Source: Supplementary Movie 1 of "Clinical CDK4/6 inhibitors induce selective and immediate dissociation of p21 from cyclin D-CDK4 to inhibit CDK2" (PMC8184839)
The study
The authors study how stably cyclins and CDK inhibitor proteins bind CDK4, CDK6 and CDK2 inside the nucleus of living cells. They fuse a CDK to a shortened lamin A (Δ50 lamin A), which anchors it at the inner nuclear membrane, and use photobleaching (FRAP) to follow a fluorescent binding partner.

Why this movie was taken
It is part of testing the method. Cells (human RPE-1 according to the methods; the movie legend does not name the line) were co-transfected with CDK6-GFP-Δ50 lamin A and mRuby3-p16 (D84N), a cancer-associated mutant of the CDK inhibitor p16. mRuby3 at part of the nuclear periphery was bleached with a laser and the mRuby3 signal was then monitored. Single greyscale panel, spinning-disc confocal; the channel is not labelled but is presumably mRuby3. Whether this cell received the cytoskeleton-stabilising drugs used in most FRAP runs is not stated. Clock hh:mm:ss, from about -5 s to 5 min, 60 frames, about 5 s apart. Scale bar 10 µm.

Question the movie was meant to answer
How does the mRuby3-p16 (D84N) signal at the bleached part of the nuclear periphery behave over time after bleaching?

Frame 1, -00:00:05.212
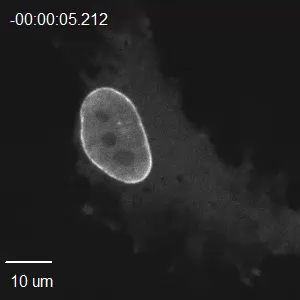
P16 (INK4a) normally restrains the cell cycle by binding CDK4 and CDK6, which keeps D-type cyclins from forming active kinases with them and so preserves Rb's block on S-phase entry. In this cell CDK6 is fused to Δ50 lamin A and so held at the inner nuclear membrane as a nearly immobile bait, while mRuby3-p16 (D84N) is the prey. In other work, D84N weakens p16's grip on CDK4/6. Bleaching one stretch of the rim will test how tightly it holds: if p16 leaves CDK6 quickly, unbleached p16 from the nucleoplasm should replace it and refill the gap; if the complex is long-lived, the gap should persist.

Before the bleach, the mutant is still recruited to anchored CDK6, since the signal, presumably mRuby3, concentrates in a thin, continuous rim around the interphase nucleus. A substantial pool also fills the nucleoplasm but is low in three nucleolus-like regions, and a fainter pool spreads through the cytoplasm. The nucleoplasmic pool is probably free p16 plus some bound to CDK6, including fusion not at the rim. Enrichment at the rim shows occupancy, not stability: rapid binding and release could maintain the same pattern, which is why bleaching is needed.

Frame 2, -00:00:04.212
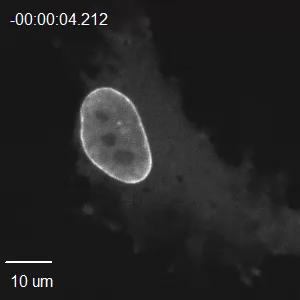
The p16 (D84N) distribution did not visibly change over this one second, as expected for a pool at steady state, with binding to anchored CDK6 balanced by release. The rim is still unbroken, the nucleoplasm and cytoplasm keep their relative levels, and the nucleus has neither shifted nor changed shape, so this is a usable pre-bleach baseline. It cannot reveal exchange, because a fluorescent p16 that leaves CDK6 is replaced by an equally fluorescent one.

A small bright focus with a fainter patch beside it, in the nuclear interior, also persists in the same place. It is probably CDK6 fusion held away from the rim, in a fold of the envelope or an internal lamin cluster, with p16 bound to it; without the GFP channel this remains a guess.

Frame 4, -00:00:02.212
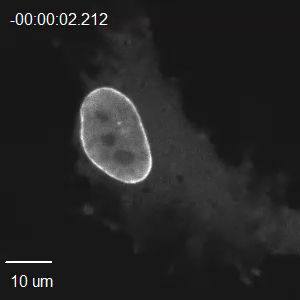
The p16 (D84N) distribution is still at steady state: over these two seconds the rim stays continuous, and the nucleoplasm, nucleolus-like regions and cytoplasm keep their relative levels, with no bleached stretch yet. Every compartment has brightened together, by almost a tenth. A rise shared by rim, nucleoplasm and cytoplasm is not p16 moving or binding, and more likely comes from mRuby3 or the recording. Recovery will therefore have to be read against unbleached rim rather than as raw brightness. No loss of signal is visible either, so a sudden gap in the rim could be put down to the laser.

The steady difference between nucleus and cytoplasm, a little over twofold, also fits a nuclear trap. mRuby3-p16 is only about 43 kDa, near the size that still passes nuclear pores unaided (40–60 kDa is often quoted as the effective limit, PMC9437005), so p16 probably builds up in the nucleus partly because CDK6 fusion holds it there. The large nucleoplasmic pool lies right against the rim. How soon a bleached stretch refills could then depend both on how quickly CDK6 sites are vacated and on whether that neighbouring pool stays bright.

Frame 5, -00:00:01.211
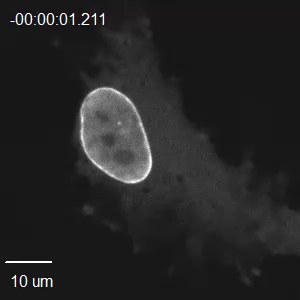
The p16 (D84N) pool stays at steady state in this last second or so before the clock reaches zero. The rim is still unbroken, the nucleoplasm, nucleolus-like regions and cytoplasm keep their relative levels, and the internal focus is where it was. The fine grain in the nucleoplasm differs between frames, but this is noise rather than p16 moving.

The nuclear envelope also holds its outline, so a later dark stretch should be traceable to the same set of anchored CDK6 sites. About four seconds of stability cannot exclude slow loss of mRuby3 over five minutes of imaging, so the unbleached rim will be needed as the internal reference. That reference can itself fall if p16 exchanges, because bleached molecules released from CDK6 would mix into the shared nuclear pool and rebind elsewhere on the envelope.

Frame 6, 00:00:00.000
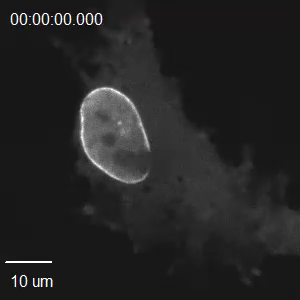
The laser has now destroyed mRuby3 fluorescence on p16 (D84N) along about 5 µm of one flank of the nucleus, where only some 15% of the rim signal is left, so the rim breaks off sharply there. The p16 and its CDK6 sites are probably still in place but dark, since the envelope on either side keeps its outline.

The loss also reaches several micrometres into the nucleoplasm, as far as the neighbouring nucleolus-like region, and the cytoplasm just outside the gap has lost about a third of its signal. Unbleached p16 must first cross this dark zone to reach the gap. Free p16 of this size would be expected to mix across it within seconds, so its still distinct edge probably means the image came very soon after bleaching, or that much of the nuclear pool is slowed by binding CDK6 fusion. The cytoplasm, which should hold little bait, can serve as the comparison for freely moving p16.

The rim at the adjacent pole has also fallen to a little over half, probably from stray bleaching, so the far rim is the better reference.

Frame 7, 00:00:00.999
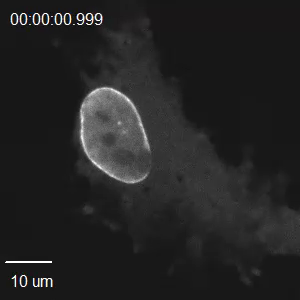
Unbleached p16 (D84N) is already moving into the bleached zone on both sides of the envelope. Within about a second the cytoplasm beside the gap has regained most of its loss, while the nucleoplasm has only partly brightened and its sharp edge has blurred. At least part of the nuclear pool is therefore mobile. This favours the first option in my last note: the zero frame caught the zone before mixing had gone far. In other work mRuby3 bleaching is almost irreversible (PMC4754705), so recovery of the dye itself should add little. The darkest nuclear signal now lies in the nucleolus-like region, which was low in p16 before the bleach, and in the strip directly against the gap, still at only about a third of its earlier level. The lag behind the cytoplasm suggests that nuclear p16 is held back by binding.

The rim lags too. The bleached stretch shows only a faint outline, far below the intact envelope on either side and no brighter than the nucleoplasm inside it. That trace may be the first bright p16 binding vacated CDK6 sites, or just the refilled nucleoplasm ending against dimmer cytoplasm. Most CDK6 sites there probably still hold bleached p16.

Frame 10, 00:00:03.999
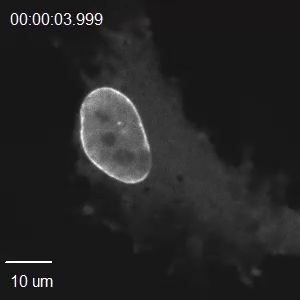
Bright p16 (D84N) is now probably binding CDK6 at the bleached envelope. Over these three seconds a thin, faint rim has emerged along the gap, reaching about 30% of its earlier level, and it is now brighter than the nucleoplasm just inside it. Refilled nucleoplasm alone would not give that, so my earlier alternative for the faint outline is weakened. At steady state, new binding needs sites to be vacated, so some bleached p16 has probably left CDK6 within seconds.

The signal rises along the whole gap while its end farther from the pole stays abrupt. This fits supply from the nucleoplasm rather than CDK6 fusion sliding along the envelope.

The cytoplasm beside the gap has essentially refilled, as free diffusion predicts. The nucleoplasm has not kept up: it is nearly level deeper in, so the nucleolus-like region stands out again, but within a micrometre or two of the gap it is still at only about half. Bleached p16 may be held there on interior CDK6 fusion, or the section may include bleached envelope sloping above and below. The dimmed pole rim has already made up about half its loss, faster than the gap. Pure release would give both the same pace, so local supply or rebinding may matter as well.

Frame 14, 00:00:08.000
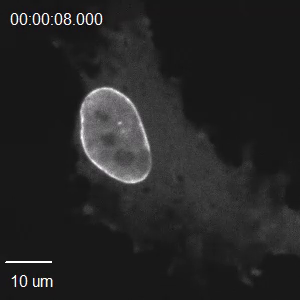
Bright p16 (D84N) keeps replacing bleached p16 on CDK6 at the envelope. Over these four seconds the faint rim along the gap has strengthened into a thin, continuous line, clearly brighter than the nucleoplasm beside it, and has risen from about 30% to about 40% of its earlier level. The gain is gradual and is spread along the gap. The abrupt step at the end away from the pole stays in place, so supply still seems to come from the nucleoplasm, with CDK6 anchored.

The nucleoplasm is recovering more slowly now. Three micrometres inside the gap it is back to about four fifths, but within a micrometre it is still only a little over half, although the cytoplasm just outside refilled seconds ago. Free diffusion should not leave such a deficit this long. Bleached p16 released from CDK6, caught again nearby, or seen on envelope just above and below the section would all keep this strip dim. The remaining deficit at the rim probably reflects how fast bleached p16 leaves CDK6 and escapes rebinding, rather than free diffusion. The rim is thus recovering over seconds, but eight seconds cannot show whether a more stably bound fraction will persist.

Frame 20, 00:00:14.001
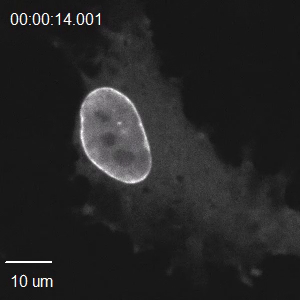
Bleached p16 (D84N) is probably still leaving CDK6 and being replaced by bright p16, but the visible gain is now slower. Over these six seconds the line along the gap has risen from about 40% to about half of its earlier level and is easier to tell from the nucleoplasm. The first seconds included quick mixing of free p16, whereas the rim's continuing, slower rise is what exchange on anchored CDK6 would produce.

The nucleoplasm between the gap and the nucleolus-like region is rising slowly alongside the rim, and next to the envelope it is still more than a third down. A pool that recovers in step with the rim is probably itself partly bound, either to interior CDK6 fusion or to envelope just outside the section. It could also mean that bleached p16 leaving the rim is caught again before it escapes. Release from CDK6, slowed by local rebinding, is then the likelier limit, but how much each contributes cannot be separated here.

The step at the end of the gap away from the pole has softened but barely moved, as expected if sites refill in place. The shortfall at 14 seconds could still be a slow phase of exchange or a stably bound fraction.

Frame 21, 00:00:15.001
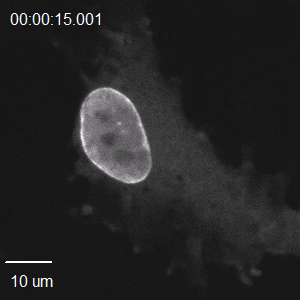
The exchange of p16 (D84N) on CDK6 shows no clear advance over this single second. The line along the gap is still well below intact rim, and the step at its end away from the pole has not moved. It looks fainter and less crisp than a moment ago, but the unbleached rim has faded by about a tenth over much of its length too, the internal focus has softened, and the nucleoplasm just inside the envelope has brightened by nearly a tenth, including at the pole the laser never hit. Read as biology, p16 would be leaving CDK6 everywhere at once. A brief shift in the height of the optical section explains it better: the section then cuts sloping envelope, which spreads CDK6-bound p16 inward from the edge.

This also suggests that some of the signal seen in the nucleoplasm near the rim can come from envelope just above or below, and so from bound p16.

One second would be expected to bring too little new binding to stand out from this variation. The result therefore neither strengthens nor weakens release as the likely limit, and cannot separate slow exchange from a stably bound fraction. Comparing the gap with the far rim over longer intervals will be more reliable.

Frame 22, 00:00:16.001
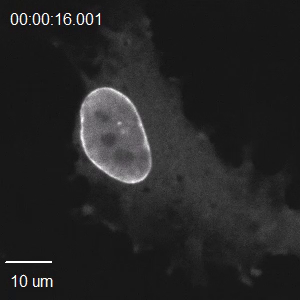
The exchange of p16 (D84N) on anchored CDK6 probably continues, but this second adds little that can be read as new binding. The line along the gap is crisp again and looks brighter than a moment ago. The unbleached rim and the internal focus with its fainter neighbour have sharpened with it, and the nucleoplasm near the envelope has dropped back. Because the laser never hit most of these, the shared return supports my last note: the dip at 15 seconds was a brief shift of the optical section, and p16 had not left CDK6.

With that lapse set aside, bright p16 now occupies CDK6 sites along the whole bleached stretch, at a little over half the earlier level. The boundary away from the pole tapers but has hardly moved, as expected if the fusion stays anchored and sites refill in place. The nucleoplasm directly beside the gap is still more than a third below its earlier level, so local supply cannot be excluded as part of the limit, along with release and rebinding.

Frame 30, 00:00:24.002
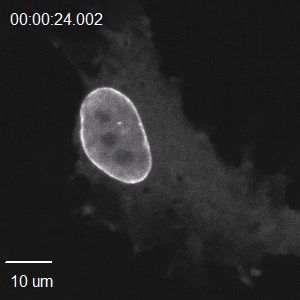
Bright p16 (D84N) is still replacing bleached p16 on anchored CDK6. Over these eight seconds the line along the gap has strengthened to about 60% of its earlier level and now stands out clearly from the nucleoplasm. The gain is small from one second to the next but adds up, while the unbleached rim shows no comparable rise, so a change in focus does not explain it.

At least part of the shortfall at 14 seconds was therefore slow exchange rather than p16 locked onto CDK6. A continuing rise this late, together with the nearly irreversible bleaching reported for mRuby3 (PMC4754705), makes recovery of the dye itself an unlikely source.

The contrast with the rim on either side is fading with hardly any shift of the gap's boundary, which still fits sites refilling in place. The nucleoplasm next to the gap is rising in parallel and remains roughly a quarter to a third down. That strip probably holds p16 that is itself bound, or recaptured after leaving the rim, so release and local rebinding together seem to set the pace. A smaller, stably bound fraction remains possible.

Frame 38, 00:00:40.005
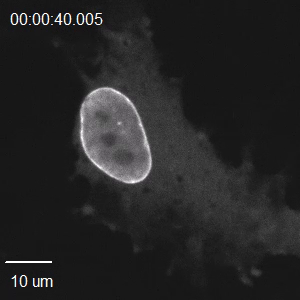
Bright p16 (D84N) has now replaced a clear majority of the bleached p16 on anchored CDK6. Over these sixteen seconds the bleached stretch gradually brightened into a smooth, continuous rim, from about 60% to about three quarters of its earlier level. It now looks nearly as bright as the envelope beside it away from the pole, but this stretch was brighter than that neighbour before the bleach, so matching it is not yet full recovery. The far rim shows no obvious fall, so the gap is closing mainly by its own gain and not because the reference is dimming.

The former step away from the pole is now hard to pick out, without having moved appreciably along the envelope, which still fits refilling in place.

Much of the slow shortfall was therefore exchangeable, and the rise has not yet stopped. Half the loss was made good in roughly 20 seconds. If release sets the pace, this mutant probably stays on CDK6 for seconds to a few tens of seconds; repeated local rebinding would make each single binding event shorter still. That fits a weakened grip, but this movie has no wild-type p16 for comparison. The remaining quarter could be continuing exchange or a stably bound fraction.

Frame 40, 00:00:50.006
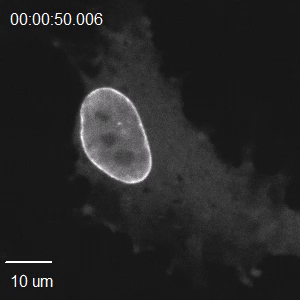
Exchange of p16 (D84N) on anchored CDK6 is still refilling the bleached stretch. Over these ten seconds it gained a little more, reaching about 80% of its earlier level, while the rest of the envelope showed no clear change. By eye it now looks as bright as the rim beside it, but it was the brighter stretch before the bleach, so about a fifth is still missing. Binding and release probably continue at the same rate as before. The visible gain shrinks because fewer bleached molecules are left at these sites, so more and more swaps replace one bright p16 with another.

The extent of refilling also shows that most CDK6 sites in the gap are still present and able to bind p16, so the laser mainly destroyed fluorescence and did little lasting damage to the bait. It narrows the room for a stably bound fraction, without yet setting its size. The nucleoplasm beside the stretch is hard to tell from its surroundings by eye but is still a little low, tracking the rim.

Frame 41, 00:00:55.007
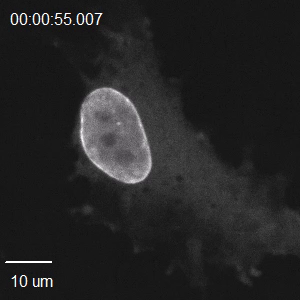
The exchange of p16 (D84N) on anchored CDK6 shows no readable advance over these five seconds. The rim has become softer and fainter around most of the nucleus, including the pole the laser never hit, while the nucleoplasm just inside it looks brighter and patchier. Taken literally, that would mean p16 leaving CDK6 at many places at once. However, the flank opposite the gap keeps its brightness, the nucleolus-like regions have changed in outline, and the faint patch beside the internal focus has nearly gone. The optical section has more likely shifted slightly in height, as at 15 seconds, so that it cuts sloping envelope and spreads CDK6-bound p16 inward from the edge.

The bleached stretch remains continuous with its neighbours and no gap has reopened, so the exchanged p16 has not been lost from these sites in particular. Its dimness here cannot be read as a stably bound fraction, because envelope slope now affects rim brightness. Whether recovery is still rising must await a return to the earlier plane.

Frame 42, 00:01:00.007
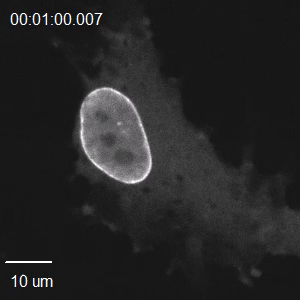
P16 (D84N) on anchored CDK6 is approaching its pre-bleach distribution. A thin, bright rim has returned around the whole nucleus, the nucleolus-like regions have their earlier outlines, and the fainter patch beside the internal focus is back. Such a prompt return everywhere, including where the laser never hit, supports a brief shift of the optical section at 55 seconds, rather than p16 leaving CDK6 and rebinding within five seconds.

With the plane restored, the bleached stretch forms a continuous rim at about 85% of its earlier level, slightly above where it stood at 50 seconds. Recovery is therefore slowing but has not clearly stopped, as expected when each swap has a smaller chance of meeting a bleached molecule. The nucleoplasm just inside remains slightly low in step with it. The remaining 15% could be bleached p16 still waiting to exchange, or a small stable fraction.

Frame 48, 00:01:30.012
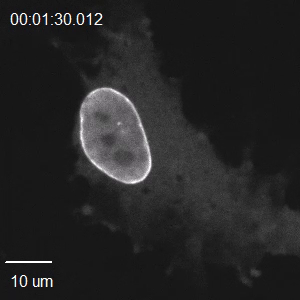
Bleached p16 (D84N) was still being replaced on anchored CDK6 during these thirty seconds. The change is too gradual to catch by eye because the stretch already forms a continuous rim, but measured against unbleached rim it rose from about 85% to about 93% of its earlier level, while the nucleoplasm just inside it rose in parallel. The whole course fits one slow process with a half-time near 20 seconds, and needs no separate slow phase. Most of the p16 that looked unrecovered at one minute was therefore exchangeable and had simply not yet left, which leaves little room for a stably bound fraction.

The unbleached rim, nucleoplasm and cytoplasm keep their relative levels, with only a few per cent loss of mRuby3. The gain is therefore not produced by a fading reference, and the approach to a plateau is not masked by strong imaging bleaching. Binding and release presumably go on unseen elsewhere: as before the bleach, a constant rim reports how many CDK6 sites are occupied, while individual p16 molecules come and go.

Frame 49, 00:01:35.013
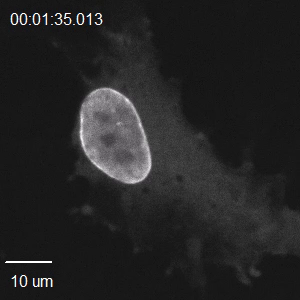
P16 (D84N) on anchored CDK6 has probably kept its occupancy, and the change over these five seconds looks like another brief shift of the optical section, as at 55 seconds. The rim has become softer and fainter, including at the pole the laser never hit, while the nucleoplasm looks brighter and patchier and the nucleolus-like regions lose their clear edges. At the same time, faint cell processes stand out more at the cell margin beyond the lasered end of the nucleus. Release of p16 from CDK6 would not explain those, but a different height through the cell would. The section may have moved toward the substrate, catching sloping envelope and thin cell edges.

The softening is strong at both poles and along the lasered flank and absent on the opposite flank, as expected if the envelope slopes more in some places than in others. The bleached stretch is still continuous with its neighbours, so its lower brightness is not evidence of lost binding. Whether the last few per cent have been filled cannot be judged until the plane returns.

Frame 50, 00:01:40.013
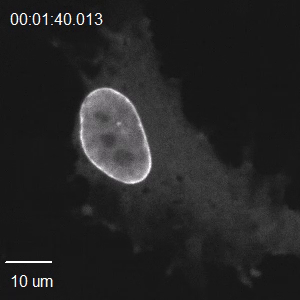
P16 (D84N) on anchored CDK6 is now close to its visible steady state. A thin, bright rim is back around the whole nucleus, the nucleolus-like regions have regained their outlines, the internal focus and its faint neighbour are distinct again, and the thin processes at the cell margin have faded. Envelope, nuclear interior and cell edge reversing together supports a brief shift of the optical section at 95 seconds, and argues against p16 leaving CDK6 and rebinding within five seconds.

At this plane the once-bleached stretch is continuous, with no lasting dark segment, and stands at about 94% of its earlier level, little different from 90 seconds. Recovery is thus flattening at around a minute and a half. Nearly all the p16 bound there before bleaching was probably exchangeable. The last few per cent could be the tail of exchange, a small stably held fraction, or a slight change in how the section cuts the envelope.

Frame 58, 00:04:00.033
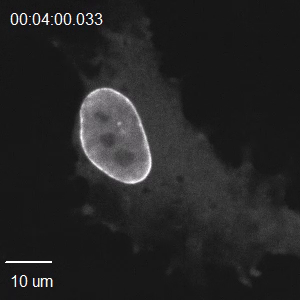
P16 (D84N) on anchored CDK6 remains at its visible steady state. Over these 140 seconds the once-bleached stretch stayed continuous and even with its neighbours, with no further gain and no reopened gap. The recovery therefore shows no second, minutes-long phase that can be seen by eye, which strengthens the reading that nearly all the bound p16 was exchangeable, most of it within the first minute. The rim, nucleoplasm and cytoplasm also keep their relative levels, so binding, release and any slow passage through nuclear pores are probably still balanced.

The internal focus and its fainter neighbour have held their place for about four minutes. This fits p16 swapping on and off a fixed structure, probably CDK6 fusion in a lamin cluster or envelope fold. The nucleus and cell margin have hardly moved either, which would suit treatment with the cytoskeleton-stabilising drugs, but a quiet untreated cell could look the same.

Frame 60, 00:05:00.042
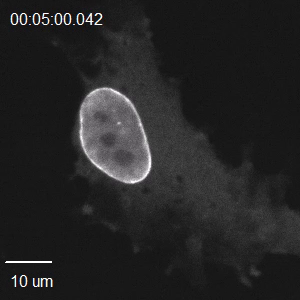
The p16 (D84N) distribution did not visibly change over this last minute. The once-bleached stretch is still a continuous rim, at about 95% of its earlier level, and the nucleoplasm, nucleolus-like regions and cytoplasm keep their relative levels. The internal focus holds its place too, though its neighbour looks slightly fainter, within the variation seen before. The plateau has thus lasted about three minutes, after a recovery that had reached about 85% at one minute and about 95% by two. Any stably bound fraction is at most around 5%.

The bright rim and its rapid refilling together suggest that anchored CDK6 stays substantially occupied while individual mutant molecules come and go. Abundant p16 in this co-transfected cell probably helps, because each vacated site is soon rebound. At lower, natural levels, such a short-lived hold could leave CDK6 more open to D-type cyclins, which would suit a cancer-associated mutation. That is a guess: this movie shows neither cyclins nor kinase activity, and how far D84N shortens binding needs the wild-type comparison.

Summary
CDK6 fused to Δ50 lamin A serves as a fixed bait at the inner nuclear membrane, and mRuby3-p16 (D84N) is the exchanging partner. Before bleaching (-5 to -1 s), p16 formed a continuous rim, with further pools in the nucleoplasm and, more faintly, the cytoplasm. At 0 s the laser cut about 5 µm of rim to some 15% and darkened the nucleoplasm and cytoplasm beside it. The cytoplasm refilled within about 4 s, as free p16 should, but nucleoplasm next to the gap was then only about half recovered. The rim, relative to unbleached rim and its own earlier level, reached about 30% at 4 s, half at 14 s, 60% at 24 s, 75% at 40 s, 85% at 60 s and 93% at 90 s. It then stayed near 95% to 5 min, apart from brief softening at 55 and 95 s (and earlier at 15 s), probably shifts of the optical section. The gap filled along its length with its edge almost fixed, which fits bleached p16 leaving anchored CDK6 and bright p16 taking its place. Release and local rebinding probably set the pace.

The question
The mRuby3-p16 (D84N) signal at the bleached periphery recovers almost completely, with a half-time of about 20 s, and levels off at about 95% after 1.5–2 min. The stretch looks even with its neighbours by 40–50 s, but it was brighter than the neighbour away from the pole before bleaching, so that look comes before full recovery.

Most bound mutant is therefore exchangeable, probably staying on CDK6 for seconds to tens of seconds, and any stably bound fraction is about 5% or less. Recovery of the dye is an unlikely explanation: mRuby3 bleaching is nearly irreversible (PMC4754705), and in the paper's other movie mRuby3-p21 on anchored CDK4, with cyclin D1, stayed below a fifth a minute after bleaching in the DMSO cell. That bait and partner differ, so it is not a measure of D84N. Without wild-type p16 or a GFP channel, this movie cannot show that D84N causes the fast exchange.

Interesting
First, nucleoplasm within a micrometre or two of the gap recovered slowly, nearly in step with the rim, and was still 20–30% low at 24–40 s, while cytoplasm just outside refilled in seconds. p16 held on interior CDK6 fusion, recaptured near the rim, or seen on envelope above and below the section could explain it. The partly bleached pole also recovered faster than the gap, which release alone would not predict. Confidence that the lag is real is high, in its cause low; bleaching nucleoplasm alone, with and without the bait, and bleaching stretches of different length would test it.

Second, a bright internal focus held its place for five minutes. It may be p16 on CDK6 fusion in an envelope fold or lamin cluster; a similar focus appears in the other movie with a different CDK and partner, which points to the lamin-anchored bait. Its identity is still a guess; GFP imaging, z-stacks and bleaching the focus itself would test it.

Third, p16 stayed a little over twofold enriched in the nucleoplasm relative to the cytoplasm, although a protein of this size may cross pores slowly. Binding to the bait may trap it there. Confidence is moderate; comparing cells lacking the bait, or carrying a CDK6 unable to bind p16, and bleaching the whole nucleus to measure import, would test it.

